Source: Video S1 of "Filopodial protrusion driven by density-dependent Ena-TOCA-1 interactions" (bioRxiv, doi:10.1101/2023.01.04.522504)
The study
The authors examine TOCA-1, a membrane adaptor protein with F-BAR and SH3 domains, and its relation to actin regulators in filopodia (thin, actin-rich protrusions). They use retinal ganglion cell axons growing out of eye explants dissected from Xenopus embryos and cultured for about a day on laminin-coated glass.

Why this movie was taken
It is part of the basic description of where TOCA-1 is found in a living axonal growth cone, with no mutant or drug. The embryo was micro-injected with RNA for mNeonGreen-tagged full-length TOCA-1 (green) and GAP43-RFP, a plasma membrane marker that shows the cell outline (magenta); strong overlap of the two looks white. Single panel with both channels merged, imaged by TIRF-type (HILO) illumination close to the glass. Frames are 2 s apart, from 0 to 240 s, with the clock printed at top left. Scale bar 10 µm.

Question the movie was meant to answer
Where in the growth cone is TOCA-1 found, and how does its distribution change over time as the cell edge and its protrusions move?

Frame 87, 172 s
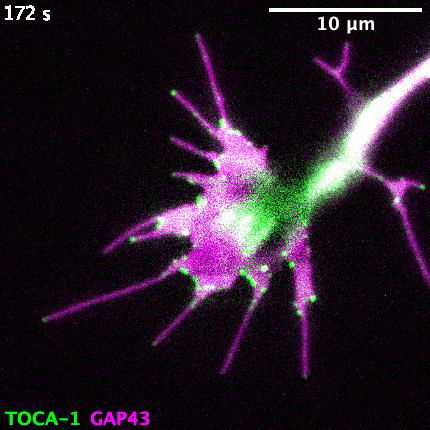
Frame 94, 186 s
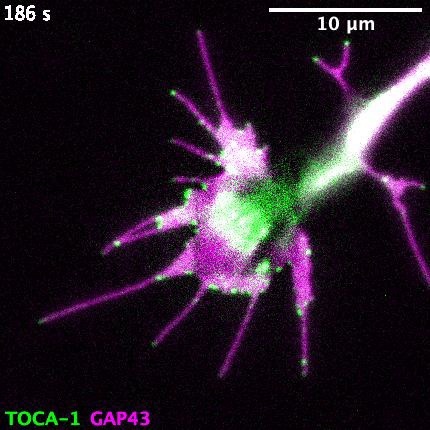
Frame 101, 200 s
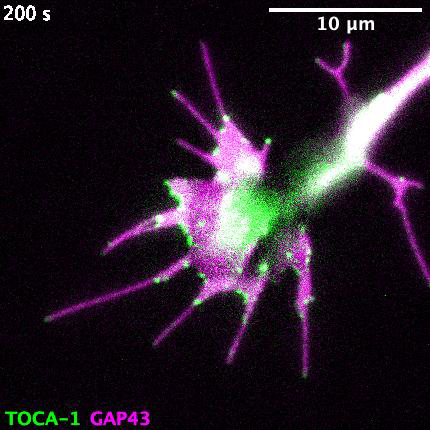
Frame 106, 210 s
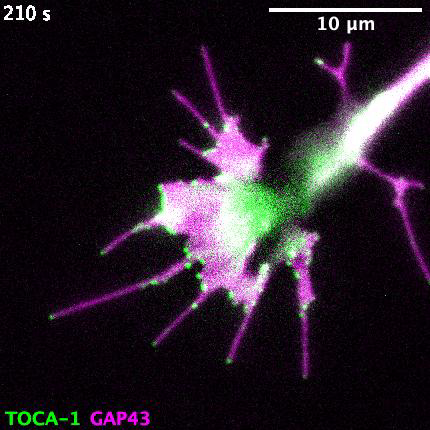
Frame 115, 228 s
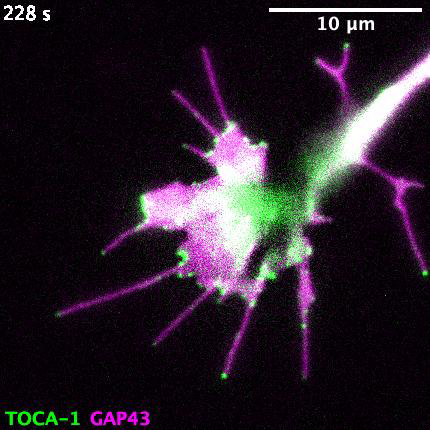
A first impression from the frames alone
A large TOCA-1 and GAP43 cluster stays fixed to the substrate for over 30 s while the edge around it turns over. Frames: a large spot rich in both markers sits at nearly the same place from about 170 to 204 s, with a stretched remnant to about 218 s, moving by no more than about 0.2 µm in the sampled frames. Meanwhile the veil advances past it, recedes, and a dark gap opens beside it. Note 15 saw it barely move but did not follow its lifetime. Most edge puncta reorganise within seconds, and inward-drifting ones cover 0.06-0.1 µm/s, so retrograde flow should have carried this one 2 µm or more. Established: TOCA-family proteins and N-WASP take part in invadopodia in other cells, and growth cones can form podosome- or invadosome-like structures. Inference: this may be a TOCA-1 structure anchored to laminin (adhesion-coupled, invadosome-like or a stable invagination), a third class besides protruding-edge and drifting puncta.

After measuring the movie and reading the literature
One TOCA-1 spot stays fixed behind moving edge
In one crawling nerve-cell tip, one cluster of the protein TOCA-1 appeared just behind the edge shortly after nearby membrane began to dim, and a bright TOCA-1 site stayed at that place until the movie ended 74 seconds later.

First, the limits. This is one spot in one growth cone. Whether it is adhesion, an invadosome or a curved rim cannot be tested here: no actin, adhesion, contact or depth readout exists. Other veil-dimming events were not counted. None of the three other movies shows a clear match, and none is a fair test.

The observation itself is sound, and the site lasts longer than stated. The spot is absent at frame 82, clear at frame 84 (166 s), two-lobed at 86 and fused by 88. In frames 86-103 it wanders 0.07 by 0.25 µm, with net displacement under 0.03 µm and image drift of at most 0.1 pixel. The site is bright in every frame to 240 s, but after about 210 s it joins a bar and then an edge, so one identity is not proven to the end.

It is not simply thicker membrane: from frame 82 to 92 TOCA-1 rose from 84 to 241 grey levels while GAP43 fell from 197 to 166. Upstream, GAP43 began to fall at 146-154 s, before the spot appeared, and the left side followed. A GAP43-rich strip in line with the filopodium remained, with the spot at its inner end. My favoured reading, at about 55 %, is a cluster held where a filopodium root stayed attached beside lifting veil. Attachment and lifting are inferred; the order of events is one coincidence.

Several measurements weaken the claim of a third class. Some neighbouring puncta were nearly as slow, at 0.005-0.016 µm/s, so the expected 2 µm of flow is not established locally. My tracker found long static tracks in all three long movies, including 26 in the mutant, many of them noise in bright axon. Another static focus sat in a filopodium crotch of the same cell for 86 s. An earlier dark gap shows no obvious static focus by eye.

Persistence is already in the source: 46 % of 107 tracked puncta persisted at the plasma membrane (published version). Fig. 2A comes from this cell but its insets show other events. A related curvature sensor, ArhGAP44, gathers at inward deformations left by retracting lamellipodia, and filopodium shaft adhesions overrun by lamellipodia are known in fibroblasts. What is left as new is a single fixed spot behind the edge, timed after local dimming. It is a modest lead, worth a count of detachment events with a contact readout.

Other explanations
Ordinary persistent punctum at a stable filopodium base, veil dimming coincidental (28 %): for, the authors count 46 % of puncta as persisting and S1 has another static base focus; against, it arose 0.7-1.2 µm behind the edge shortly after the dimming began.
Invadosome-like or adhesion-coupled structure (7 %): for, fixed, sub-micron, interior; CIP4 promotes invadopodia (abstract); against, it ends a filopodium-aligned strip. No actin, adhesion or matrix readout, so neither shown nor excluded.
Stalled endocytic invagination or carrier (5 %): for, TOCA-family biology; against, 0.4-0.9 µm and no departure.
Successive puncta or molecular exchange at one site (about 5 % before 210 s; plausible later): no gap in any frame, but 2 s sampling and saturation cannot exclude it.
Membrane fold or focus alone: contradicted by opposite green and red changes.
Debris or bleed-through: absent before frame 83; the paper's laser control shows almost none, though for mNG/mScarlet rather than GAP43-RFP.

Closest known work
Nearest: PMC11006392 (opened), published version with the same movie. Same: TOCA-1 puncta that persist at the membrane, and puncta that coalesce. Left as new: one sub-micron spot fixed behind the edge, appearing after local membrane dimming.
PMC4381785 (opened, passages): ArhGAP44, a curvature sensor, enriches at inward deformations left by retracting lamellipodia. Different protein and cell; no fixed spot in the passages read.
PMC4167701 (opened, first part): filopodium shaft integrin adhesions in fibroblasts overrun by lamellipodia. Similar geometry, different molecule.
PMC6549137 (opened, passages): CIP4/FBP17 in cortical neurons; no match in the passages read.
PMC5273811 (abstract only, not opened): CIP4 and invadopodia.

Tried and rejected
Drift, repeated frames, bleaching: none. Membrane thickness alone: contradicted. Static-track counts: not specific, since the mutant movie also gives 26 hits and many lie in saturated axon. Green at matched GAP43: the distribution reaches 243 at the 90th percentile because it includes the bright central domain, so it does not show the spot to be exceptional for the whole cell; only the before/after change at the site does. Late blob areas merge with neighbours and were not used. Literature searches for growth-cone invadosomes gave no matching paper, in open-access titles and abstracts only. Not run: a systematic count of veil-dimming events with and without a static spot.

